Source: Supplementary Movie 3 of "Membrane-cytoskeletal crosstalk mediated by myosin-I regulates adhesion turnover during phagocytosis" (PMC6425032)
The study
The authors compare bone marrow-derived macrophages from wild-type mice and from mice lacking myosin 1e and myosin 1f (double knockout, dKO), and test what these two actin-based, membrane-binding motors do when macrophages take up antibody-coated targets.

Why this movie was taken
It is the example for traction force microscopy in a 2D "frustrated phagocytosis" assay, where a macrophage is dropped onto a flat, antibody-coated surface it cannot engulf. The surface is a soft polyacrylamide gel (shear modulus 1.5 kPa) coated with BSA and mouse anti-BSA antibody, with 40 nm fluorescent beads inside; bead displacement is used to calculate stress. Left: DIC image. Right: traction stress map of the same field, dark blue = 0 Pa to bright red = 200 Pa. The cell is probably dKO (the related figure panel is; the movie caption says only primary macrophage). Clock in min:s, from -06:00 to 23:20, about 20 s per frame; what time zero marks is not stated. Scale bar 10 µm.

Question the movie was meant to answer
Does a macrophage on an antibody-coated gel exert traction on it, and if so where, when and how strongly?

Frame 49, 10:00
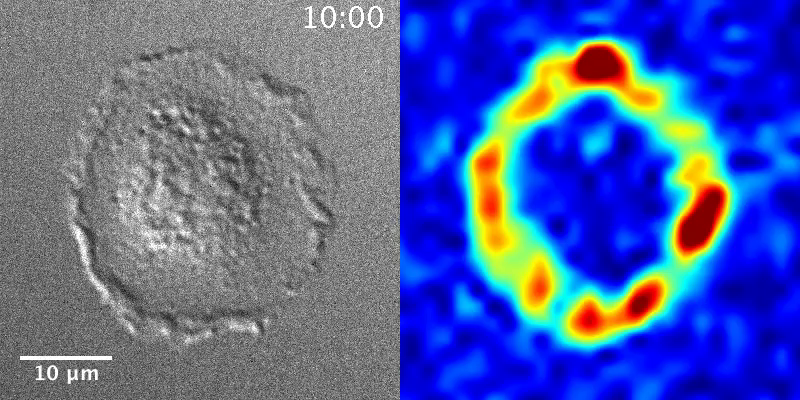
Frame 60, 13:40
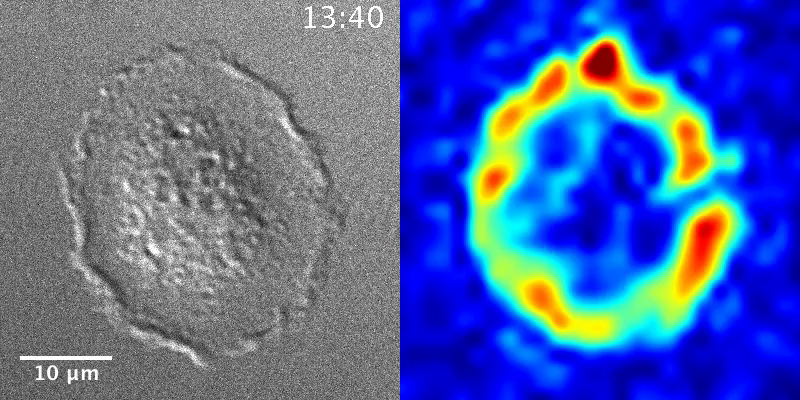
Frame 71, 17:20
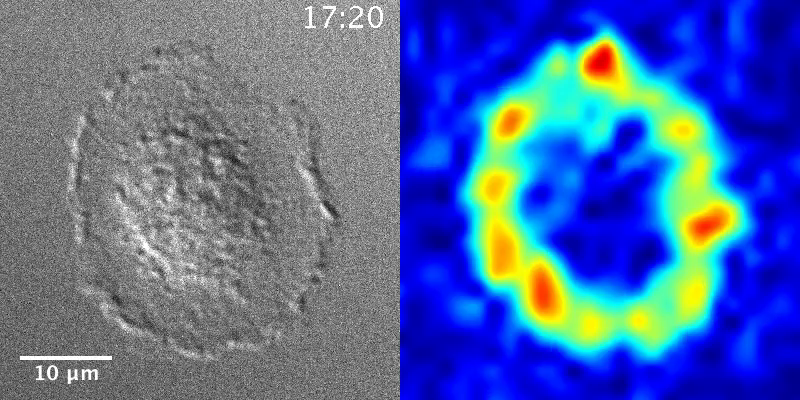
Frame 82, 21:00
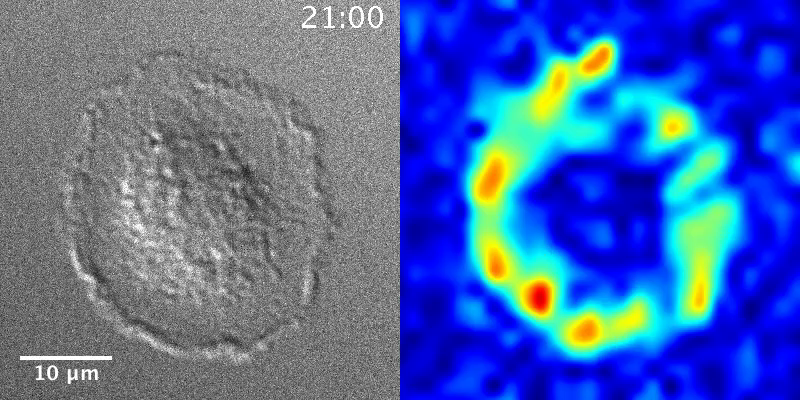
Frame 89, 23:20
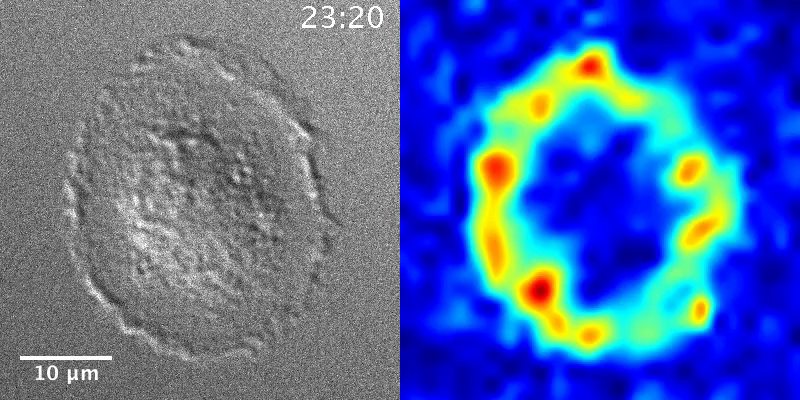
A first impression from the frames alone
One strong grip stays at the same gel position for about 16 minutes. From about 07:20 to 23:20 the apex peak recurs within roughly half a micrometre of the same gel position (estimated by eye) in nearly every sheet frame. Its load rises above 200 Pa, dips, spreads sideways at 19:40 and returns. Meanwhile the neighbouring margin advances, retracts and re-advances. A long-lived anchor with changing load would separate adhesion lifetime from force. If the cell is dKO, this hints at slow adhesion turnover and is the property to compare with wild type. A local gel or bead feature that favours high computed stress is the main alternative.

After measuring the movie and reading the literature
Strong pull stays put, within coarse force mapping
In one macrophage on an antibody-coated gel, one patch of rim keeps pulling hard on the same few micrometres of gel for about 17 minutes, but the force map's 1.7-micrometre grid makes the spot look more precisely pinned than can be known, so one long-lived grip cannot be told from many short ones.

What is missing comes first: this is one cell in one traction movie, with no adhesion label, no raw bead images and no wild-type traction movie. Cause and mechanism are untested.

A macrophage that lands on an antibody-coated gel spreads, pulls on it around its rim, and then almost stops. The first reader noticed that one strong pull, at the top pole, seemed fixed to the gel for 16 minutes.

The persistence is real. With the colour map converted to stress, the apex grid point stays above 140 Pa from frame 38 to 89, about 17 minutes with gaps of at most one frame, the longest run in the ring. Its load averages 190 Pa in frames 41-77 and 160 Pa afterwards, dips to 135, and is 179 Pa in the last frame. Before the cell arrives the spot is ordinary gel. Clockwise of it the margin retracts and re-advances in kymographs read by eye, while the apex keeps its stress. Values above 200 Pa cannot be read, because the display saturates in half the frames.

The precision is not real. Stress maxima, including noise before any cell is present, sit on a 1.75 um lattice, matching the Methods' 1.73 um grid and 3.46 um windows. The peak is on the apex node in 31 of 49 frames and on the next node in 15. Nor is the apex alone: a lower-left node is a local peak in 35 of 49 frames, the right vertex in 30, and the apex is the strongest node, ties included, in only 15.

Under this pattern, load fluctuations at ring nodes decay within about 1-2 minutes, more slowly at the apex. Actin puncta in the paper's dKO movie were tracked for a median of 50 s, at most 200 s, a lower bound from another cell. These fit a persistent zone of replaceable adhesions, but one lasting anchor with changing load would give the same map.

The genotype idea cannot be tested on traction. Fig. 2a labels this cell dKO and shows the spot at three times without comment; strain energy did not differ between genotypes. The paper reports slower dKO actin turnover. Coarse actin patterns last longer in dKO in one movie pair, not in Movie 13.

Elsewhere, some phagocytic teeth stay where they formed, though most move, and phagocytic podosomes are called short-lived. What is left as new is a coarse dwell time in one cell: a new case of a known kind, of modest interest.

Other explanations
1. One adhesion or cluster that truly lasts about 17 min with changing load (about 20%). For: longest run above 140 Pa, survives neighbour retraction, returns after 19:40, slower load decay than the ring; PMC8585483 reports some stationary actin teeth. Against: no adhesion label, 3.46 um window, peak on the neighbouring node in 15 of 49 frames, puncta tracked 200 s at most.
2. Fixed gel, bead or IgG feature that favours high stress (about 12%). For: static bias exists, pre-cell map halves correlate 0.78, and pre-cell noise along the ring correlates 0.24 with later stress (no significance test). Against: apex background is average, signal more than 10 times background. Stiffness, bead density and IgG could not be checked.
3. Drift, duplicate frames or display only (about 3%). Against: no duplicate stress frames; load fluctuates well above noise. Saturation clips height, not the presence of the spot.
4. dKO-specific slow turnover as the cause (about 5%). For: paper's slower dKO actin turnover; coarse actin pattern 0.67 in dKO Movie 16 vs 0.38 in WT Movie 15 at 2 min. Against: one cell each; fine-scale pattern does not differ in that pair (0.29 vs 0.34); Movie 13 coarse 0.46 vs 0.35 at 1 min and -0.14 vs 0.00 at 2 min; strain energy equal in WT and dKO; no WT traction movie.

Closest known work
Nearest opened: PMC8585483 (passages): phagocytic teeth, some stationary on the target from early to late stage, more commonly moving at about 5.6 um/min. Same: fixed force-bearing sites occur in FcR phagocytosis. Differs: actin on 3D particles, no 17 min traction trace. Left as new: only the coarse dwell of a traction zone on a planar gel, in 1 cell.
PMC6425032 (source, opened): same cell and map, slow dKO adhesion turnover; no traction dwell time.
PMC9329332 (opened, passages): phagocytic podosomes are shorter-lived with higher turnover than other podosomes; bears against one 17 min adhesion.
PMC13142426 (opened, passages): Myo1e/f dKO RAW cups and podosomes with microparticle TFM; nothing on planar traction-site lifetime in those passages.
PMC11082129 (opened, passages): TFM guide; undersampling coarsens traction and PIV window size contributes error.
PMC2581916 (abstract only): fibroblast spreading, edge velocity and traction, stable adhesions in late spreading.
Kovari 2016 and Rougerie and Cox 2020 (frustrated phagocytosis TFM): known only through citation in PMC8585483, not opened; they could contain the same behaviour.

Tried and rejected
Gel anomaly at the apex before the cell arrives: none seen, 43rd percentile of boxes. Duplicate stress frames: none. Apex as unique site, or peak fixed on one node: rejected. Simulated blob between nodes: linear upsampling snaps fully, cubic partly, consistent with the lattice. Automated DIC edge radius: unreliable at timestamp, scale bar and faint margin, so kymographs were read by eye. dKO vs WT actin persistence: one pair for, one not; movement and TIRF brightness confound it. Searches found no report of minutes-long fixed traction sites in frustrated phagocytosis, though the two nearest TFM papers were not reachable. Not run: pole curvature against stress.

